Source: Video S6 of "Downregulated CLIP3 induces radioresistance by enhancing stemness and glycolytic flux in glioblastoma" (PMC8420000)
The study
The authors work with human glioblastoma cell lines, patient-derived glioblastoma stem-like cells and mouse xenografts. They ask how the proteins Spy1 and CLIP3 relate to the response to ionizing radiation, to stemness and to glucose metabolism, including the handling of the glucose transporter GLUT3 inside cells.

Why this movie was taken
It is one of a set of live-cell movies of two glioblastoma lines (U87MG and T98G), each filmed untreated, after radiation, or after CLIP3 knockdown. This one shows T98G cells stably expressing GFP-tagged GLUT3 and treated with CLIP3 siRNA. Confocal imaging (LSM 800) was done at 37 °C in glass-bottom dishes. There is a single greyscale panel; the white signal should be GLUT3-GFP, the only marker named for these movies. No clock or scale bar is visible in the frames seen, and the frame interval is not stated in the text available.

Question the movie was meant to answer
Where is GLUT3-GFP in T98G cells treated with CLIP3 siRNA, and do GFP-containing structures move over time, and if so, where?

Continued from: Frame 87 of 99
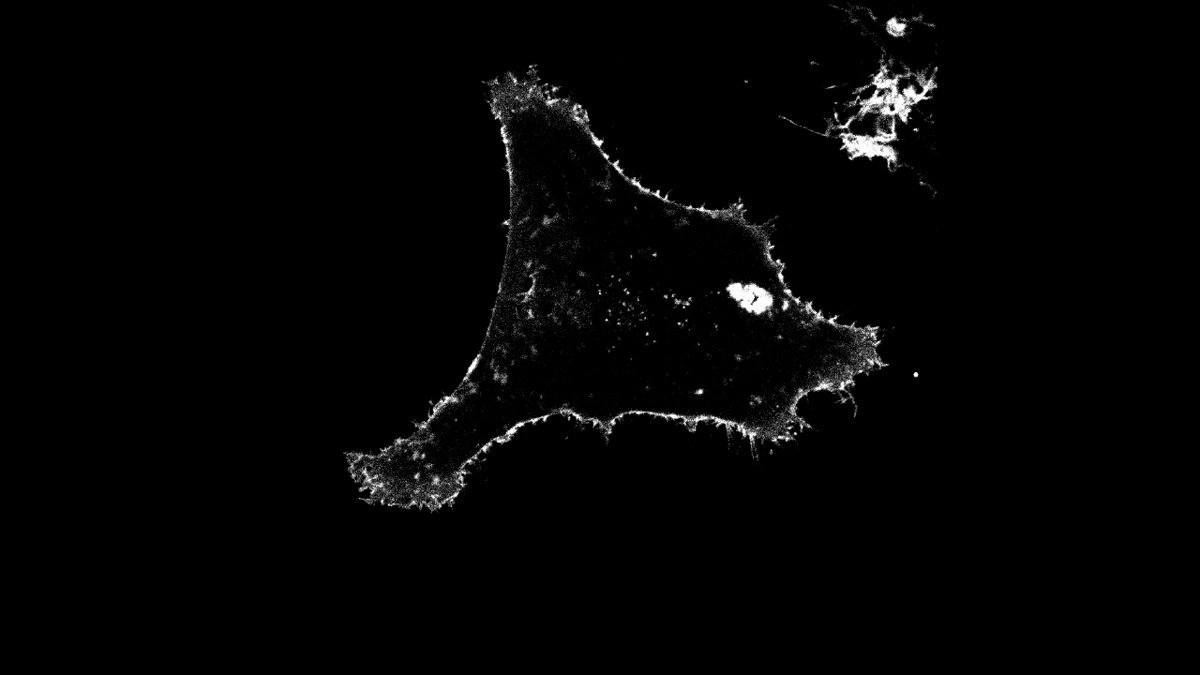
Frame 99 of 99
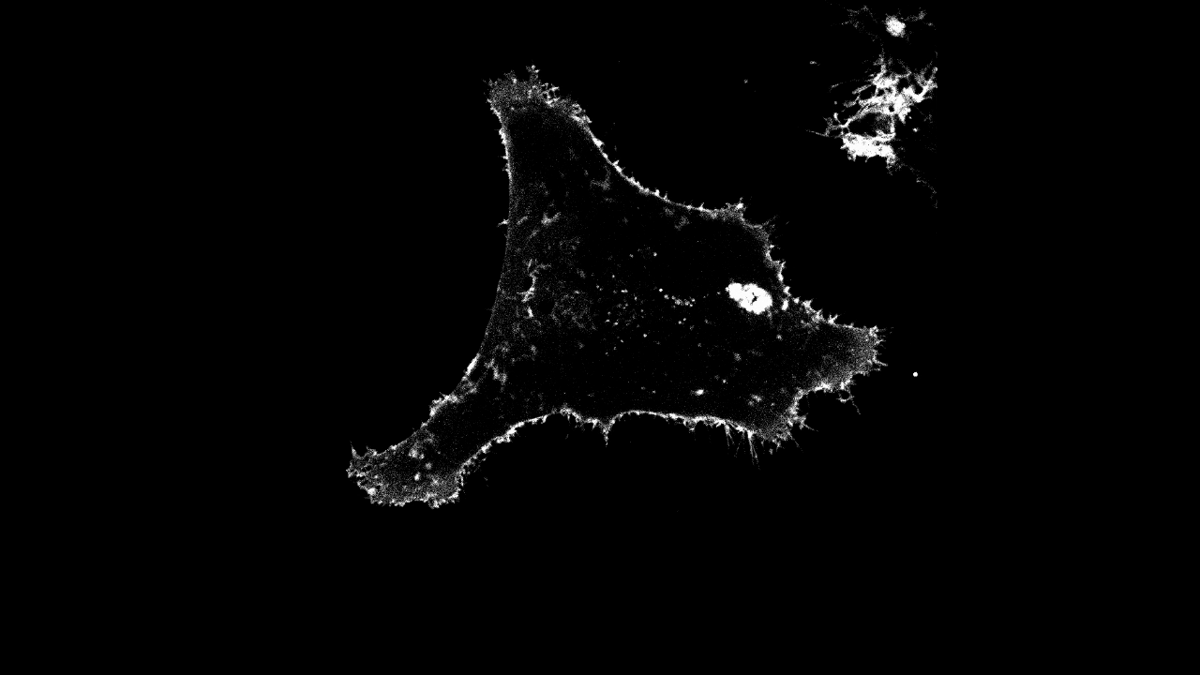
The cell ends much as it began, with GLUT3 in its surface outline and a central cluster of puncta, and no visible net exchange between them. The row facing the bright mass keeps its place but is still loosely changing: a punctum moves in from the cluster side, brightens and settles at its inner end by frames 96–97. The compartment that had left the row continues back toward the cluster, about 5% of the cell's length from its furthest point by frame 98. Both movements fit endosomes shuttling within the cell. The side streaks and lower-margin fibres sharpen in their old pattern at the end, again fitting focus rather than delivery.

The edge keeps remodelling. The curved fibre below the right-hand protrusion thins and dims but keeps most of its length, with a side branch that closes into a small loop near the margin. The lower-left flank loses spikes and smooths, probably through local actin remodelling. The neighbour's long fibre is hidden at 91–95 and long again at frame 98, so it tilts out of the section and does not retract for good.

Stable distribution does not exclude balanced recycling or fast vesicles, and one cell alone cannot attribute it to CLIP3 loss.

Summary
GLUT3 supplies glucose to the cell only from the plasma membrane, and its surface level depends on the balance of delivery, endocytosis and recycling. In this T98G cell, GLUT3-GFP stays in two pools from frame 1 to frame 99: a continuous surface outline with fibres and folds, and a central cluster of puncta, probably endosomes. The protrusions stay anchored, and the concave edges shift outward by only about 1% of the cell's length. Near-glass surface signal fades and returns repeatedly (returns at frames 5, 15, 22, 26, 31–32, 45–49, 58, 67–68, on alternate frames at 76–82, at 87 and at the end), in the same pattern each time. That fits unstable focus, not endocytosis and exocytosis. Signal also dims slowly overall, perhaps by bleaching. Inside the cluster most puncta move locally, but a few make traceable excursions of up to about 9% of the cell's length, and some reverse. The edge remodels, probably through actin: a flap below the right-hand protrusion loops at 43–46, grows a spike from about 51 and ends as a thin branched fibre; loops line two protrusions by frame 71; a lower-left flap extends at 72–77 and is lost by about 81. The frame interval is unknown, so rates cannot be given.

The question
Location is fairly clear: GLUT3-GFP lies mainly at the plasma membrane, with a smaller set of central puncta. Structures do move. The row facing the bright mass broadly keeps its place, while other puncta rearrange within tens of frames. One punctum leaves the row at about frames 17–22, travels toward the right-hand protrusion, pauses, goes further by 72, then comes back from about 77 to 98. A compact compartment near the lower margin moves about 6% of the cell's length toward the same protrusion between frames 16 and 47, while its broad neighbour stays fixed. A third runs out toward the upper protrusion and back (34–44). No punctum is seen to reach or leave the membrane, so net direction is not shown; fast vesicles and balanced recycling remain possible. The bright mass cannot be assigned to either pool. The companion T98G movies, of different cells, also show mainly surface GLUT3: the untreated cells have few internal puncta, while the irradiated cells have a cluster of larger ones that also move locally. Cell shape and focal level differ and knockdown is not measured here, so none of this can be attributed to CLIP3 loss.

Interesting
First, most puncta are confined while a few shuttle. In other cells, early endosomes mostly move short distances with occasional longer runs either way, and dynein drives most long inward ones [PMC3167862]; in neurons some GLUT3 puncta carry Rab11 [PMC4297405]. I am confident of the movement, less so of the identity. Rab5, Rab11 and LAMP1 markers, fast volumetric tracking and nocodazole would test this.

Second, GLUT3 marks ruffle-like loops and short-lived flaps at protrusion tips. Remodelling could carry transporter along passively, or macropinocytosis could take it up. I am moderately sure of remodelling; no uptake was seen. A general membrane marker, labelled dextran and actin or PI3K inhibitors would separate these.

Third, the compact bright mass keeps its place and has a dark gap. It could be a GLUT3-rich compartment, an overexpression aggregate or an overlying fragment; confidence in any one is low. Z-stacks, photobleaching recovery, organelle markers and staining of endogenous GLUT3 would decide.

